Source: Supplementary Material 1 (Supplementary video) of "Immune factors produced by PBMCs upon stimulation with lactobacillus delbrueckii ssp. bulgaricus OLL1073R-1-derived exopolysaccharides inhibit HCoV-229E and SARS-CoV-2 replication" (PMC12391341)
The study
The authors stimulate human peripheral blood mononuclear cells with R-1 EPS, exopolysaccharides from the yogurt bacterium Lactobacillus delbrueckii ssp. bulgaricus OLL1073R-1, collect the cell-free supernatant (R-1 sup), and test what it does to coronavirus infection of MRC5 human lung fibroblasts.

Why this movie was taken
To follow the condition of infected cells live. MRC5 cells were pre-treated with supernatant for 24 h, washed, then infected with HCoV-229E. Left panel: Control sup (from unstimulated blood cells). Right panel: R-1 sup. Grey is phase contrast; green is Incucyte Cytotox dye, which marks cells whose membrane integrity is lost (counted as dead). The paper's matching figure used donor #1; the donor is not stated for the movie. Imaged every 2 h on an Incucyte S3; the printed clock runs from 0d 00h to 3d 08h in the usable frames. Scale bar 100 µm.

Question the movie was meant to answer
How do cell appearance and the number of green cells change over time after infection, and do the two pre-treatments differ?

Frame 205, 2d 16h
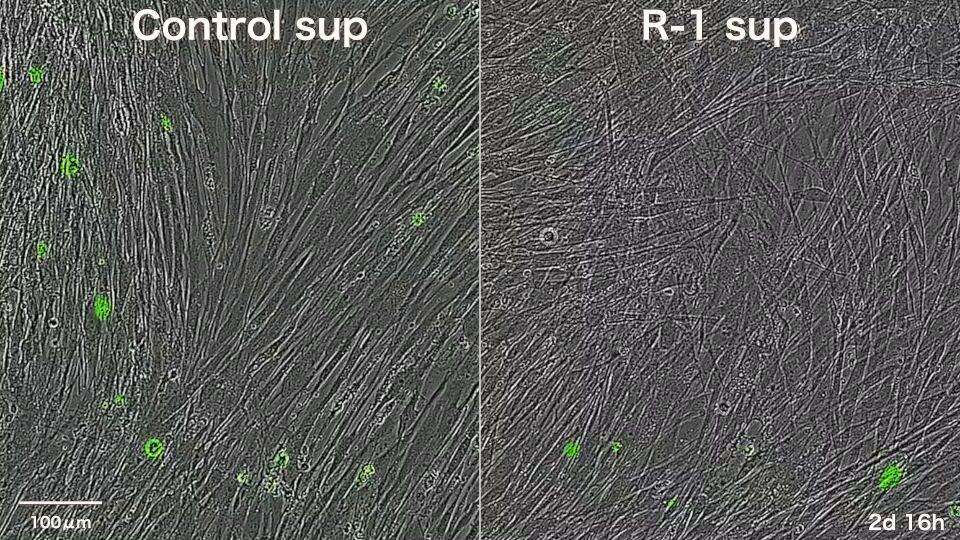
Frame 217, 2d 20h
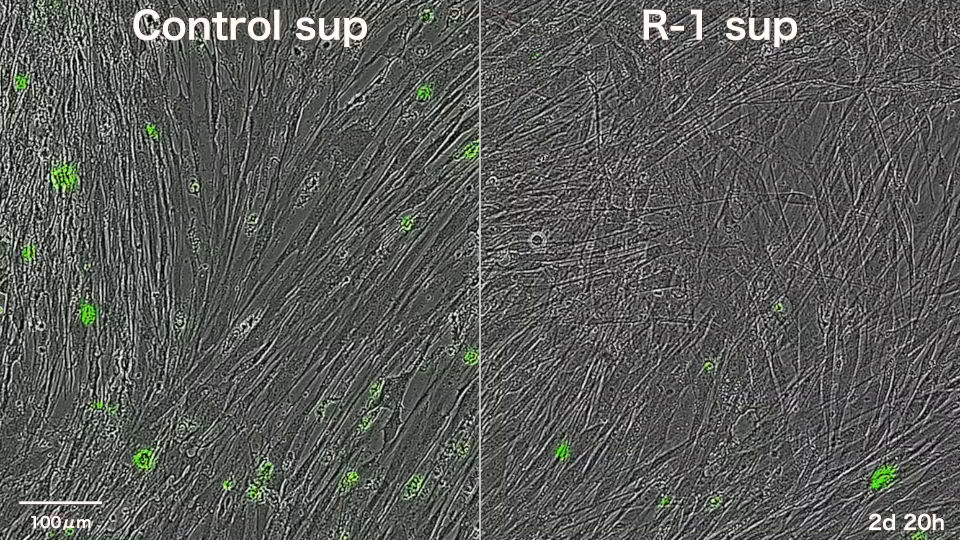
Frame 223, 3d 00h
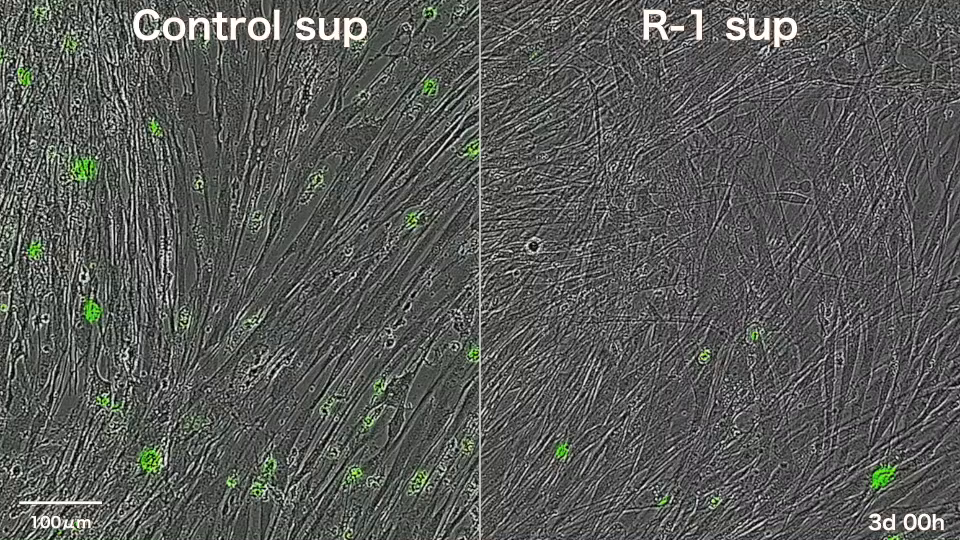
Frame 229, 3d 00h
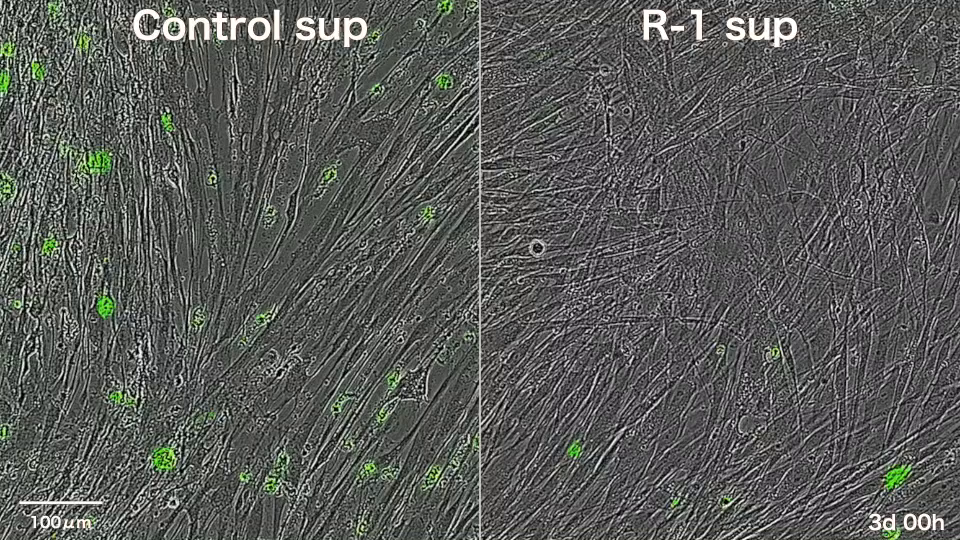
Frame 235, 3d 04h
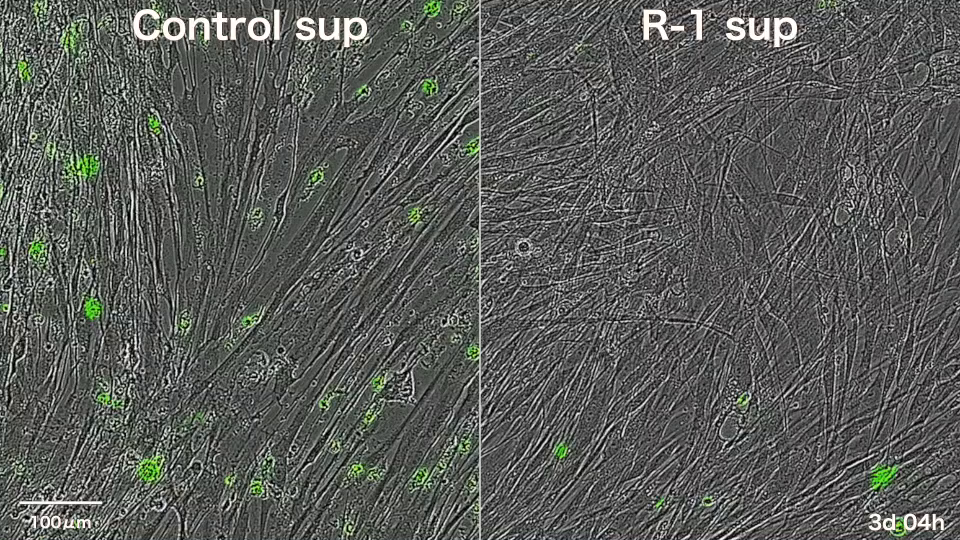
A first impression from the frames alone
Shape collapse precedes membrane failure by a variable lag. Seen: fibroblasts turn into granular, refractile clumps or beaded strands that exclude Cytotox. Some gain signal within about 2-4 h, while others, including the large granular patch and the clumps in the diagonal bundles, stay mostly unlabelled for 6 h or more. The first R-1 death shows the same order. Established: dyes of this class report loss of membrane integrity, a late step. Inference: cytoskeletal and adhesion failure come first, so dye counts undercount injury at any moment, and the variable lag hints at more than one death route. The collapsed but dye-negative stage is the most useful unlabelled readout here.

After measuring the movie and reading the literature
Infected lung cells crumple hours before staining dead
In one field of coronavirus-infected lung fibroblasts, all 20 clearly visible dye-positive cells that were scored crumpled before a dead-cell dye entered, mostly 2 to 6 hours earlier; the order is expected, and the movie cannot show that the delay truly varies or that there are several ways of dying.

What cannot be tested comes first. There is no uninfected movie and no caspase, annexin or nuclear marker, so the cause of collapse, the failing structure and the death route are all open. The scored cells were also chosen because they ended dye-positive.

Within those limits the order is real. The movie holds 43 two-hourly images. I registered them, scored collapse in phase-only strips and measured dye separately. In 20 of 20 scorable Control cells collapse came first: 2 h in four, 4 h in seven, 6 h in eight and 14 h in one. Averaged over 41 objects aligned on dye onset, phase texture rises from about 6 h before dye while random positions stay flat, although these spots were already somewhat textured 20 h earlier. Automatic onset preceded dye in 18 of 19 detected cells, tying once, but agreed with my timing in only 14.

In the R-1 panel the order is clear in 3 of 8 objects. The first death is granular at 44 h and green at 46 h. Five others turn green in layered cells with little or no clear earlier collapse. The order is therefore shown for well-spread Control cells in one field, not for all deaths.

The claim of a variable lag is weaker. A single 4.5 h delay, sampled every 2 h with an assumed one-image scoring error, gives the observed spread; with perfect scoring it would not. The one 14 h cell becomes 6 h by automatic onset, and a higher dye threshold lengthens the median to 6 h.

One test went partly against this simple reading. Starting from 34 texture jumps with at least 12 h of follow-up, 23 labelled (18 later, 2 together, 3 earlier) and 11 stayed dark. These were not confirmed as cells. A dark curl beside a labelled cell suggests fragments without nuclei, which a DNA dye cannot mark, but that is inference. I therefore put the single ordinary sequence at about 65%.

The paper counts green objects and shows 0 and 84 h images; it reports no shape score or lag. Any positive lag means that dye counts miss some collapsed cells, by an unmeasured amount. The biology is expected: HCoV-229E causes shrinkage, detachment and caspase-dependent lysis in other cells, shrinkage before rupture is classical, and rounding is already a label-free virus readout. What remains new is a rough delay in MRC5 cells.

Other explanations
1. More than one death route. For: 11 of 34 forward events dark for at least 12 h, 2 labelling after >12 h, 5 of 8 R-1 objects with no clear pre-stage. Against: lags of scored cells are unimodal; the single 14 h lag is 6 h by automatic onset; dark events were not verified as cells. No pathway test. About 12%.
2. Dark clumps are processes or debris without a nucleus; a DNA dye could not label them. For: dark curl 43 um from a labelled cell that collapsed at the same time; tails stay dark while one spot glows. No nuclear marker, so inference. About 50% for the longest-dark clumps.
3. Detection lag: dye enters earlier but below the display cutoff. For: threshold moves the median from 4 to 6 h; slow rise; dimmer cells tend to longer lag. Against: flat pre-onset values. Contributes about 60%, whole effect 15%.
4. Wrong-cell association in layers. Against: random-position controls. For: baseline texture already 1.2, and 3 of 34 events with dye first. Under 5% for the main order; likely for bundle and R-1 objects.
5. Crowding, handling or light rather than virus. Untested without mock; the paper's counts are far lower in R-1-treated infected wells, which is indirect. About 7%.

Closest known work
Nearest: PMC11209299 (opened). Same virus; in BEAS-2B/Huh7, shrinkage and detachment coincide with LDH release at coarse time points, caspase-3/8 and partly GSDME dependent. Left as new: only a rough 2-6 h shape-to-dye delay in MRC5, from one field.
PMC12697764 (opened): time-lapse of HeLa with annexin V and SYTOX; shrinkage and blebbing, delayed secondary necrosis, GSDME dispensable. Same order; toxin or drug, not virus.
PMC11311753 (opened): label-free kinetic imaging of rounding as an earlier readout than lysis (VSV-GP, NDV, ORFV); so the proposed unlabelled readout exists. It also notes slight rounding in mock wells.
PMC5363721 (opened): Ad5-infected cells round then bleb with low PI, EnAd gives sudden blisters with early membrane loss; shape and membrane loss already used to separate routes.
PMC6249643 (opened): label-free optical CPE in VACV, HSV and rhinovirus.
PMC6294780 (not opened, search hit): events preceding rupture in pyroptosis.

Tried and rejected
Number of dark clumps at 84 h as a measure of undercounting: rejected, since some peaks are intact bundles and many collapsed late. Automatic texture onset for lag size: rejected (5 of 19 differ from my scoring by 8 h or more; lags up to 20 h), kept for order only. Forward events for a rate of non-labelling: not used as a rate, because the dark fraction depends on threshold (24/56, 11/34, 4/16) and events were not verified. Objects #5 and #7 (already clumped) and #13, #16 (ambiguous) not lag-scored. Fixed-position backtracking of #1 and #2 fails because they move. Lag versus collapse time: no relation (rho -0.12, P=0.62). My first count of 2 of 8 R-1 objects was corrected to 3 after measuring R7.

